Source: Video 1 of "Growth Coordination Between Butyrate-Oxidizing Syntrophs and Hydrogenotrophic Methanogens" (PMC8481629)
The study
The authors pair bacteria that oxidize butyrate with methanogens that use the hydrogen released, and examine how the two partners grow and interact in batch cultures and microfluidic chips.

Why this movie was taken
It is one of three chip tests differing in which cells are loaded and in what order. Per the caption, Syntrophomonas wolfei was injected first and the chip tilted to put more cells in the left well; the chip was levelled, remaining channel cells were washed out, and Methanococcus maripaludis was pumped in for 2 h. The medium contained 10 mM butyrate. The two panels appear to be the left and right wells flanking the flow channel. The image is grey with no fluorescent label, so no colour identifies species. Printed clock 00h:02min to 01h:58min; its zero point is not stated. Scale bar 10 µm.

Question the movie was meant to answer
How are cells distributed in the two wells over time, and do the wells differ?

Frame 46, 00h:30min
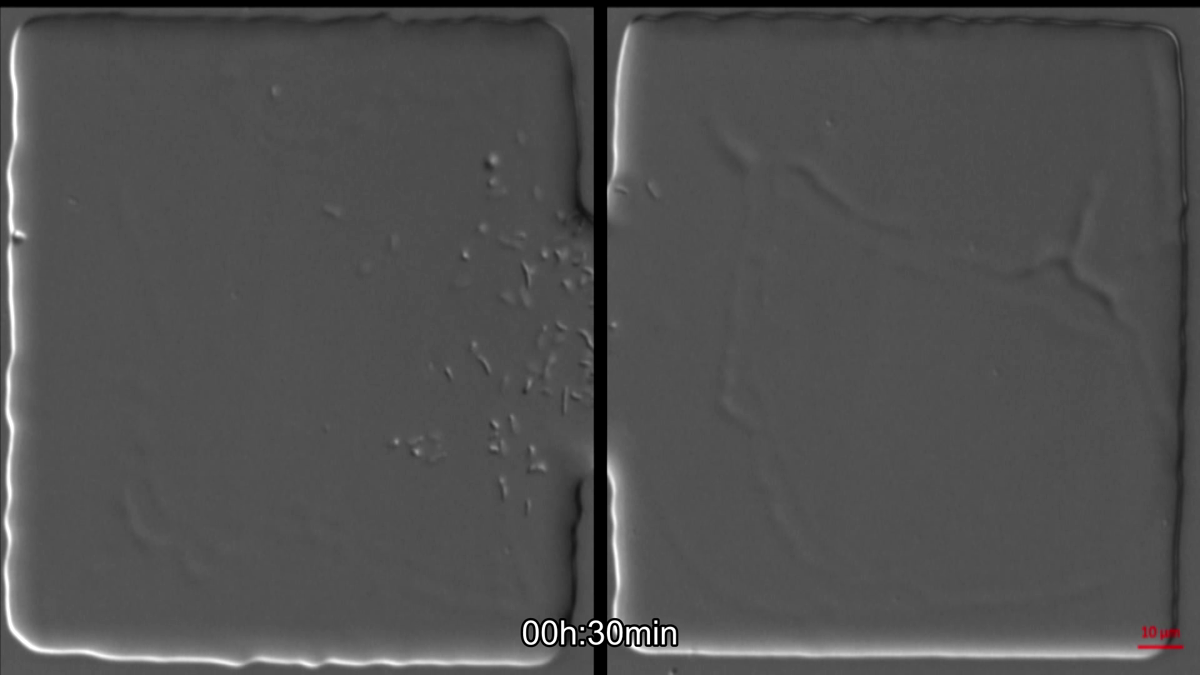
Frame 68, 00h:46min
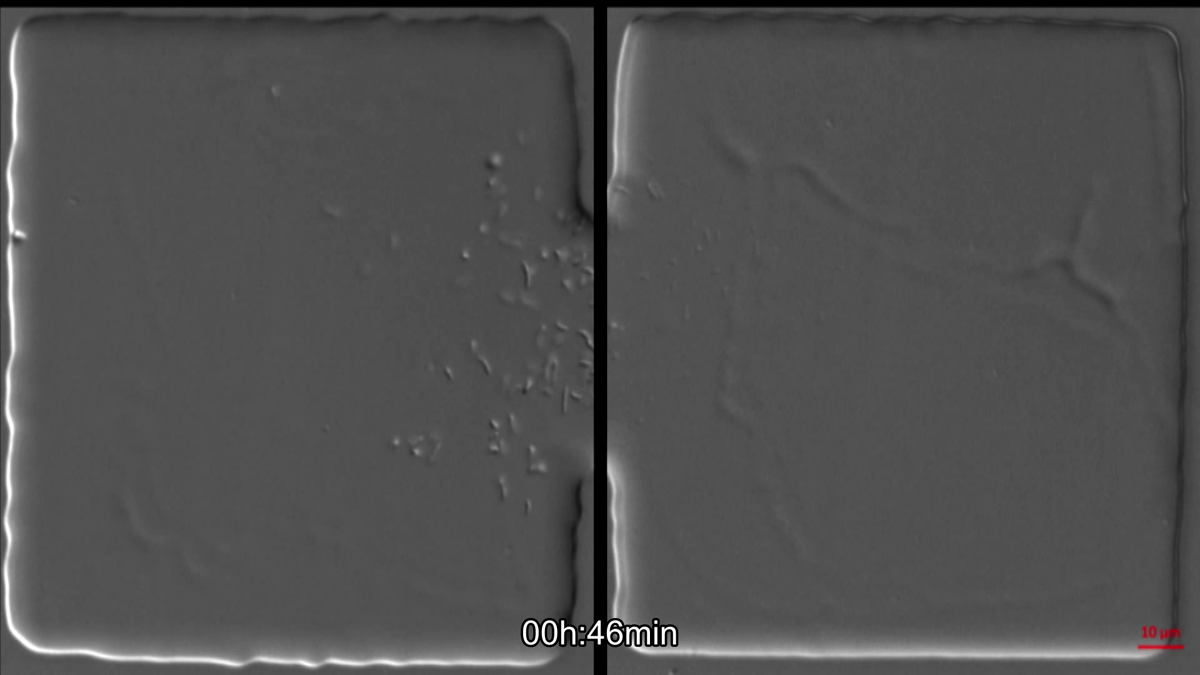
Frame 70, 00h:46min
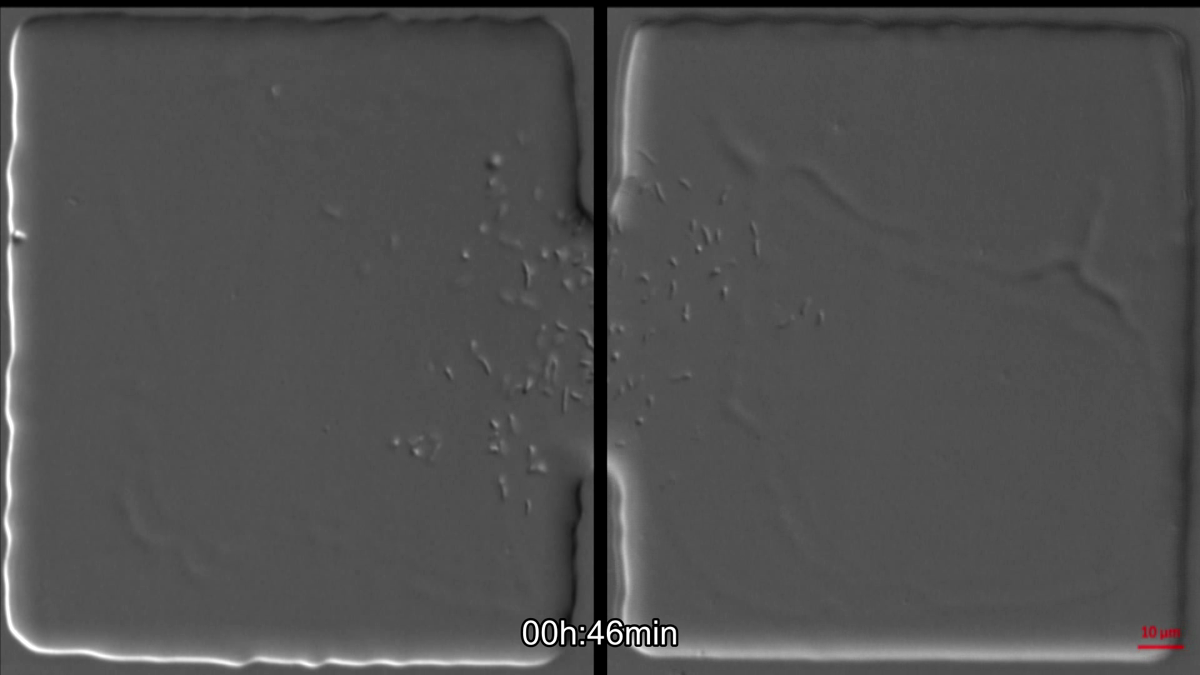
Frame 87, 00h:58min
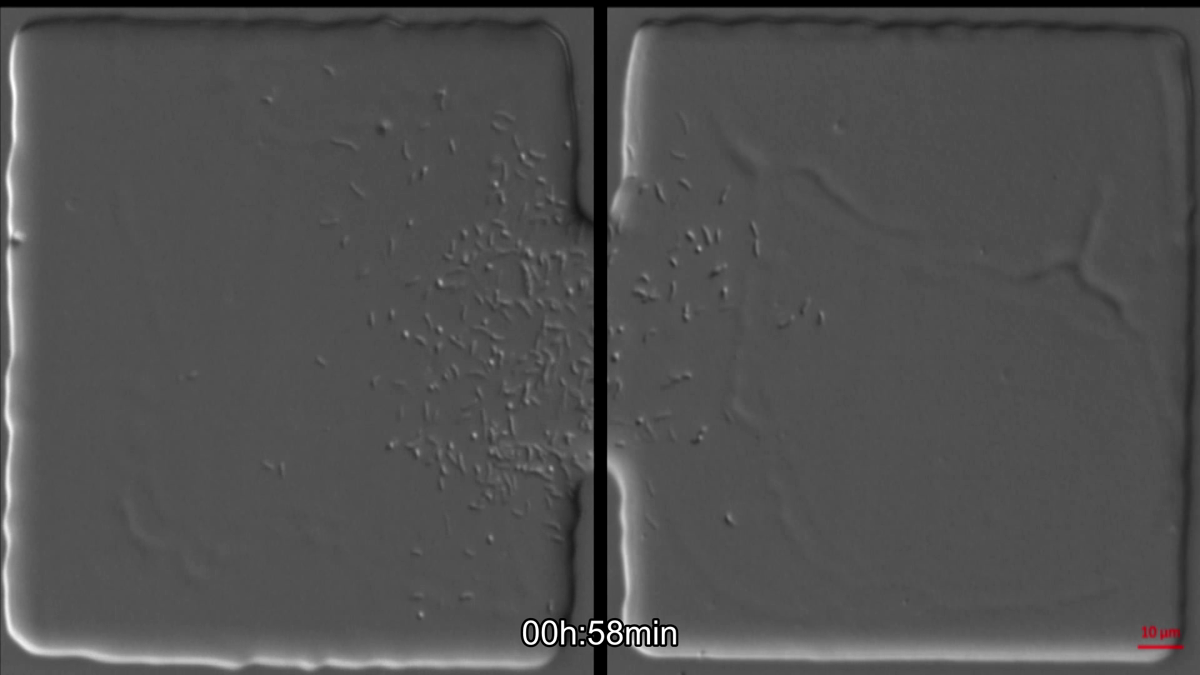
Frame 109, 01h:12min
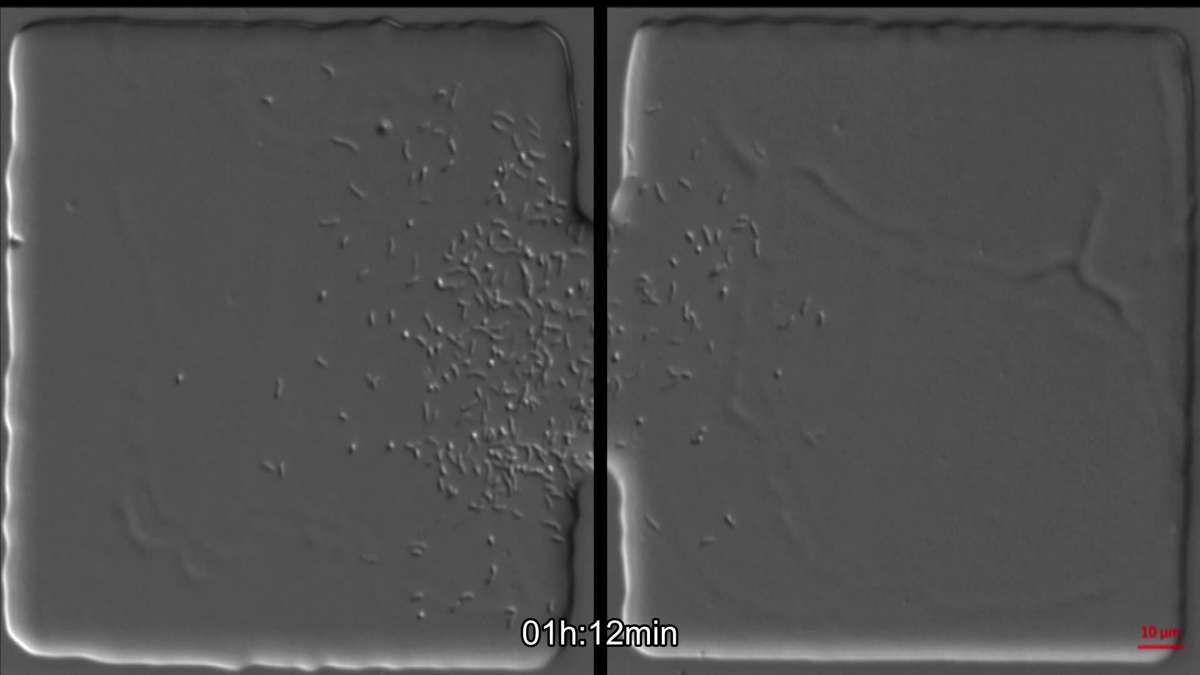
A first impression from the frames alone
The two wells restart at different clock times, so one printed clock probably joins unsynchronised records. Seen: dozens of cells strengthen in place on the right while the clock stays at 00h:46min, with a wall shift of about 2 µm. The left image is frozen from about 00h:50min to 00h:56min, then becomes a far denser view with a slight wall shift. Inference: the largest change in cell number in the movie lies in unrecorded time, possibly including the switch from S. wolfei loading to M. maripaludis pumping. If so, the clock cannot date either species' arrival, and the wells cannot be compared between the two breaks.

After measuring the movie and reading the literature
One clock joins two out-of-step well recordings
In this one film the left and right wells each freeze and then crossfade to a different, more crowded recording at different clock readings, and afterwards the left picture runs about 10 minutes behind the right, so much of the rise in cell number was never filmed and the wells should not be compared minute by minute.

The chip test asks whether a methanogen, pumped in second, gathers in the well that already holds more of its bacterial partner. That needs both wells filmed at the same times. The decisive check, raw timestamps and pump log, is not available; what follows rests on the pixels of three movies.

The first reader's observation holds. The right well stops changing at about 0:36 and is held to 0:44 while the left updates; at 0:46 it dissolves into a different recording. The left is held from 0:50 to 0:56 while the right updates, and dissolves at 0:58. These are not cells settling: intermediate frames are close to weighted sums of the frames either side, with doubled walls, a moved field and changed focus.

The timing can be tested because faint brightness fluctuations are shared by both wells. In Videos 2 and 3, 69 of 69 windows match within one frame of zero lag. In Video 1 after the joins, 15 of 15 match only with the left 13-17 frames late, about 10 clock minutes. The windows overlap, the lag drifts, and the signal has few cycles, so the offset is approximate. An earlier, shorter first-half test pointed elsewhere without significance. The crossfades are 17 frames apart, so the simplest inference is that both second recordings began together and were pasted at different clock readings. Whether the wells were in step before the joins could not be measured. Video 2 also has a join, but both wells cross it together.

Two things follow for Video 1 only. Between 0:46 and 0:58 an old left image sits beside a new right one: the count ratio falls from 6.5 to 1.0, then returns to 3.6. And the joins hold 62-63% of the left rise and 30-47% of the right rise, depending on threshold. So "the largest change lies in unfilmed time" is firm for the left well, not for the right.

Against a wider reading, the filmed hour still favours the left in number, by 1.7-1.9 to one when realigned, though the right rises more by fold. The offset therefore barely alters that comparison. How much time is missing, whether it spans the change of species, and which species any cell is, are untested; the shape test failed its own checks.

The paper cites Video 1 for preferential entry into the left well and, in the passages and captions read, mentions no join. Its chip drawing could not be displayed. This is a presentation artefact, not biology, useful only as a caution that Video 1 is weak evidence taken alone.

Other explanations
(1) Real influx of cells within one 2 min interval: cells fade in place as a near-linear blend with doubled wall edges and a focus change; 0.02. (2) Compression or frame-rate conversion alone: keyframe pulses every 12 frames are in both panels but cannot freeze one panel, move its walls and add cells; 0.02 as a full explanation, though conversion may supply the blend itself. (3) Joins real, but the left simply resumed 12 min later and the wells are in step afterwards: predicts lag 0, found in 0 of 15 windows in Video 1 while the same measure gives lag within 1 frame in 69 of 69 windows elsewhere; 0.08. (4) Chance match of slow oscillations: first and second halves agree at 16-17 and 13-14 frames, p 0.002-0.014, but from only a few oscillation cycles; 0.05. (5) A physical 10 min delay between wells: absent in Videos 2 and 3; 0.02. (6) The gap is only a refocus or reposition with little missing time: focus did change, and could reveal some peaks; 42% persistence versus 80% in the control and a 3.5-fold rise speak against it, but focus change also lowers matching; 0.15.

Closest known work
Nearest paper opened: PMC8481629, the source. Same movie and same left-over-right difference; it uses the movie as evidence of partner attraction and does not mention the freezes, joins or offset. What is left as new is only that technical fact about Video 1. No other paper was opened. Searches for a correction, related chip or taxis work and spliced or mis-timed movies returned no report of it. PMC11355451 (abstract opening only) treats stage-relocation shifts between positions in multi-sample time-lapse; similar field jumps, not a clock mismatch.

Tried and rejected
Automated shape comparison of rods and cocci: 2-12 usable new cells per Video 1 set, a simulated 1.1 um coccus is blurred to 13.7 px, and S. wolfei-only Video 3 also has round spots; species identity was dropped. By eye many cells before and after the joins are rods, suggestive only. Step-wise brightness differences gave a periodic lag pattern and were replaced. First-half lag in a check had too little overlap and pointed elsewhere (-9 to -12, not significant); redone with the full right record in checks. Some Video 2 wall-to-background pairs in a check were weak (r 0.43-0.60, not significant); like-for-like regions in a check were not. Pre-join lag: not measurable. Supplementary Figure 1: could not be displayed.

